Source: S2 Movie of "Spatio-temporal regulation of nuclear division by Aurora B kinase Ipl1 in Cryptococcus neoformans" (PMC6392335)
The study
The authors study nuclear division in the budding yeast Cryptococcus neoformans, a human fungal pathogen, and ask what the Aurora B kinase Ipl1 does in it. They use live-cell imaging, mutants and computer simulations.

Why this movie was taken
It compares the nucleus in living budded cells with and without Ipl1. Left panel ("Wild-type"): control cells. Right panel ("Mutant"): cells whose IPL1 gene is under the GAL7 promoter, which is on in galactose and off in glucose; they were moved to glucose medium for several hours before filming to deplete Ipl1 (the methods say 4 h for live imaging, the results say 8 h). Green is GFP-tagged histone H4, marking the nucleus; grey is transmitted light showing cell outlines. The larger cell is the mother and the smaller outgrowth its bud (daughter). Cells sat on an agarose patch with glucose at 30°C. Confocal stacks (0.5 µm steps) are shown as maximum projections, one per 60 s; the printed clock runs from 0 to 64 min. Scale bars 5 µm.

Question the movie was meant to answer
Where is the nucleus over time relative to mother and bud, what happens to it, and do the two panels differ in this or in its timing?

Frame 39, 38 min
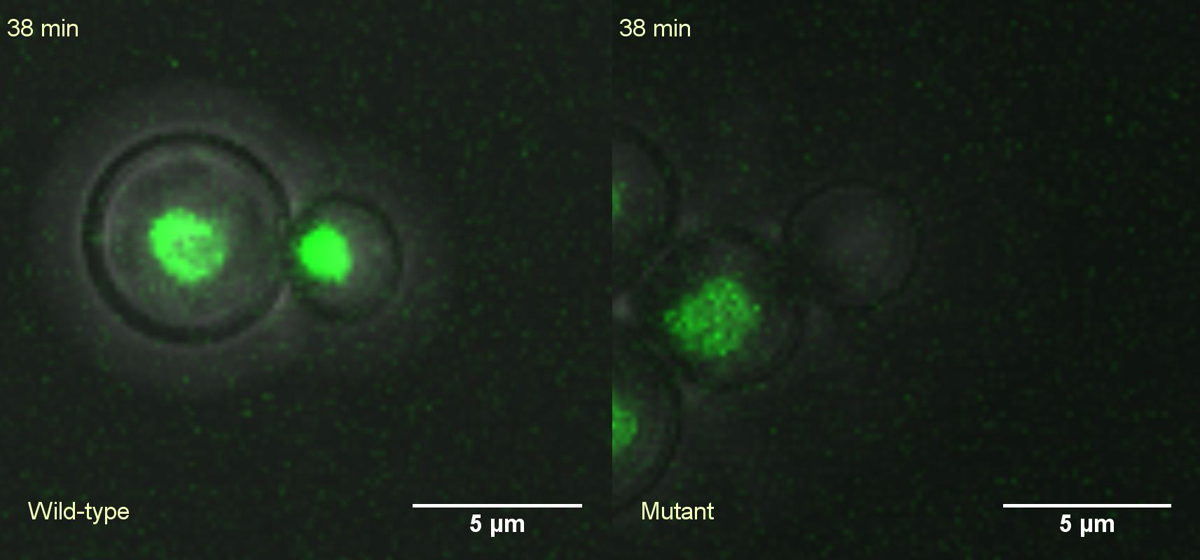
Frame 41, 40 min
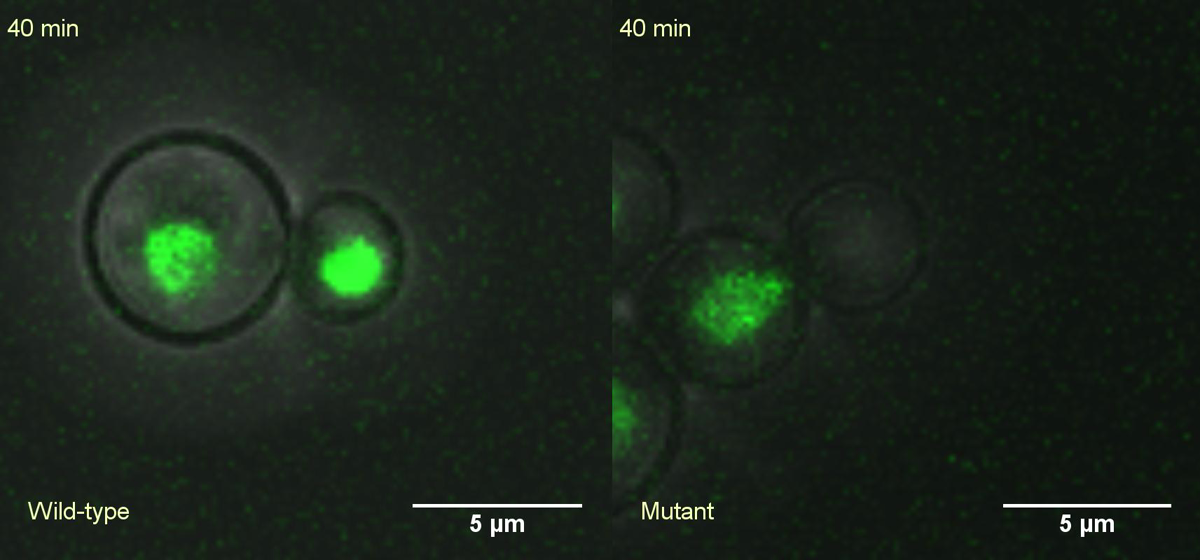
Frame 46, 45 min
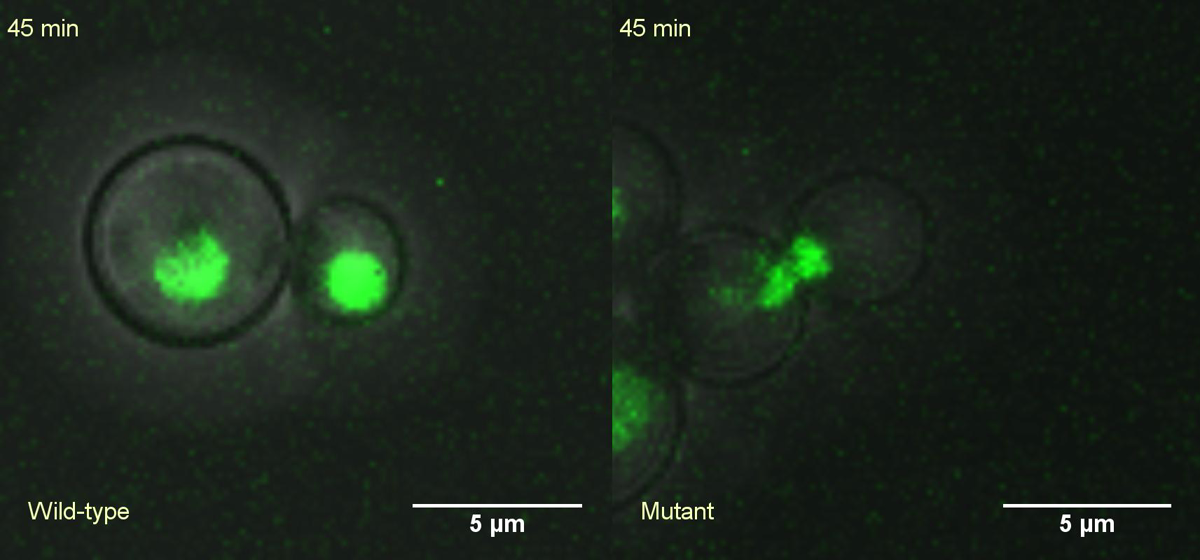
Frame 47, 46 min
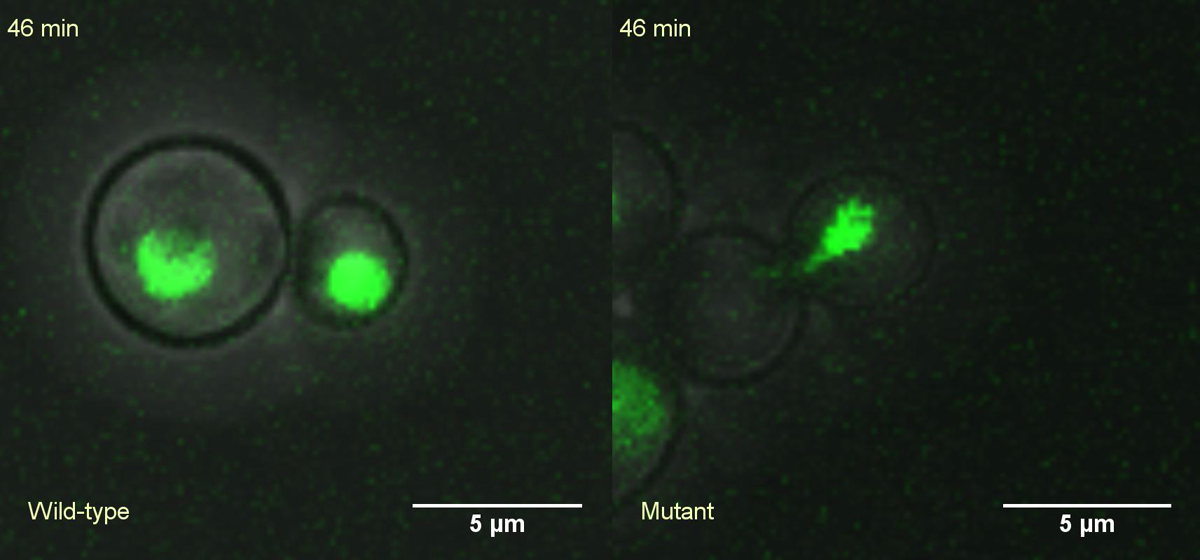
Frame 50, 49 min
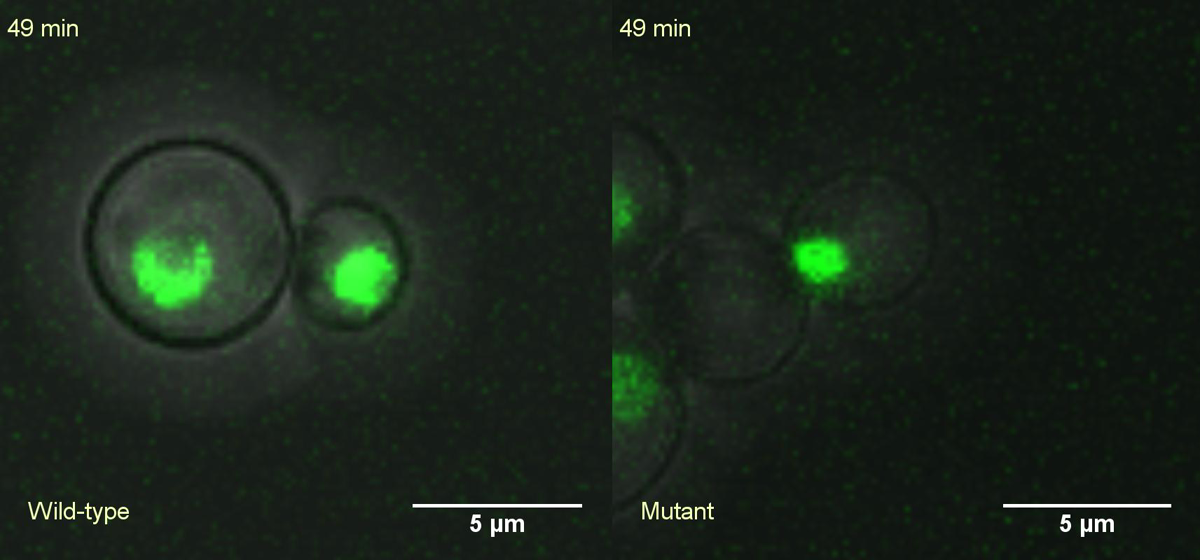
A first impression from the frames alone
The genome overshoots to about mid-bud and then recoils to the neck. Seen: at 46 min the main mass lies near the bud's centre with a tail pointing back to the neck. At 47-49 min it moves back toward the neck as the tail disappears. The wild-type mass, in its smaller bud, stays close to the neck throughout transfer and until division. Inference: the recoil could be elastic retraction of stretched chromatin, loss of a bud cortical pull, or the start of a mother-directed pull that in wild type would carry one set back. The last would mean that the reversal of force is triggered without sister separation.

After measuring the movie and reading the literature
Chromosome mass darts into bud, then slips back
In the one filmed yeast cell lacking Aurora B, the whole set of chromosomes shot to near the middle of the bud, slid about one micrometre back toward the neck within two minutes, and stayed there undivided until the film ended.

What this movie cannot do comes first: it has one Ipl1-depleted cell, one control, a histone marker and one image a minute. The cause of the movement is therefore untested.

Cryptococcus moves its whole genome into the bud before dividing it, then sends one half back. In the depleted cell (1 of 1) the genome enters late and then comes part of the way back. Its centre crosses the neck between 45 and 46 min, reaches 1.76 µm (42% of the bud's diameter), and is at 1.12 and 0.69 µm at 47 and 48 min. It stays at 0.52-0.76 µm, undivided, until 64 min. The return is 1.02-1.11 µm whatever threshold is used. Cell outlines hold still, the signal sum is steady and frames are distinct. The farthest point is a single frame.

The contrast with the control is weaker than first described. Before division its mass goes to 36% of a smaller bud, its front to 77%, with no return above 0.1 µm. But at other stages the control nucleus makes returns nearly as large: 0.74 µm in 2 min in the mother, and 0.92 µm in 3 min in the bud after division. The mutant's is the largest, by about 1.4 times over 2 min. What differs more is that it does not recover. The control panel is frozen from frame 56, so late frames cannot be compared.

The best-supported reading, at about 40%, is that a bud-directed pull was briefly strong and then lost. The paper's short microtubules and misplaced dynein make this plausible, though those come from other strains and mostly longer depletion, and its simulations enter without recoil. Ordinary to-and-fro movement in a large bud is nearly as likely. Elastic recoil explains the first minute, when the tail goes, better than the second. An early mother-directed pull is the most interesting reading and the least supported: no stretching along the axis and no crossing back follow. The crosswise shape adds little, because control masses sometimes lie the same way.

Other movies do not settle it. The S1 spot moves in and back by about 0.6 µm, but it is Ipl1, which fades and lies across the neck in mitosis.

The paper does not report the return: Fig 2D skips it and Fig S5 stops at the neck. Undivided chromatin moving to and fro at the neck is known in arrested S. cerevisiae. What is left is one measured example in another yeast, worth pole tracking in many cells.

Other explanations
(1) Ordinary to-and-fro movement of a nucleus, seen here in a large bud: about 30%, raised after a check. For: control returns of 0.92 µm in 3 min after division and 0.74 µm in 2 min before entry. Possible support: in S1 an Ipl1 spot lies 0.69, 1.08, 0.72, 0.44 µm from the neck in frames 26-29, but its contrast falls from 104 to 45 and Fig S2A and Fig 1B show mitotic Ipl1 at or across the neck, so it is not a chromatin track. Against: control moves recover, the mutant one does not, and the control mass shows no such return between entry and division. (2) Elastic retraction of stretched chromatin: about 15%. For: tail at 46 min gone at 47. Against: the mass moves another 0.43 µm between 47 and 48 min when no tail is seen; a free tail should be drawn up into the mass. (3) Start of a mother-directed pull without sister separation: about 10%. For: the control divides 3-5 min after bulk entry; dynein on both cortices; one simulated pole at the neck with microtubules into the mother. Against: no pole marker; no later stretching along the axis; nothing crosses back in 16 min. The crosswise shape is ambiguous (spindle across the neck, or a plate seen edge-on), and control masses at low aspect also lie crosswise (85 degrees, frames 30 and 32), so it carries little weight. (4) Out-of-plane or other: about 5%. Drift, focus loss and repeated frames rejected.

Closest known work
Nearest opened: PMC5365125 (passages), S. cerevisiae arrested by Cdc20 depletion, where chromatin and spindle repeatedly cross the bud neck. Same: an undivided genome moving to and fro at the neck when anaphase does not come. Different: ascomycete, nuclear envelope spanning the neck, repeated full transits. PMC6392335 (opened): nuclei and kinetochores held at the neck after Ipl1 loss, fixed cells. PMC11142667 (passages): control Cryptococcus nucleus enters the bud, divides, half returns. PMC12584667 (passages): tracks nuclei relative to the neck in Trichosporon asahii, which divides without prior entry. PMC11774493 (one passage): no such tracking in what was seen. PMC11175454, PMC6080947: search hits only. Left as new: one measured partial return within the bud in one Ipl1-depleted Cryptococcus cell, not its cause.

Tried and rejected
Drift: outlines steady to about 2 px. Focus loss: signal sum nearly constant. Repeated frames: none at 46-50; only the control panel from frame 56 on. Threshold or neck placement: return unchanged at 1.02-1.11 µm. Saturation: a few hundred bright pixels cannot shift the centroid by 1 µm. Simulation recoil: none in A or B, where position rises and plateaus within 1-3 px. S1 as a clean control: rejected, since PCNA disperses and Ipl1 fades and may relocate. My own earlier statements that the control lacks any comparable return and that the crosswise turn is distinctive: withdrawn after a check. Movement out of the plane cannot be excluded, as only projections exist.

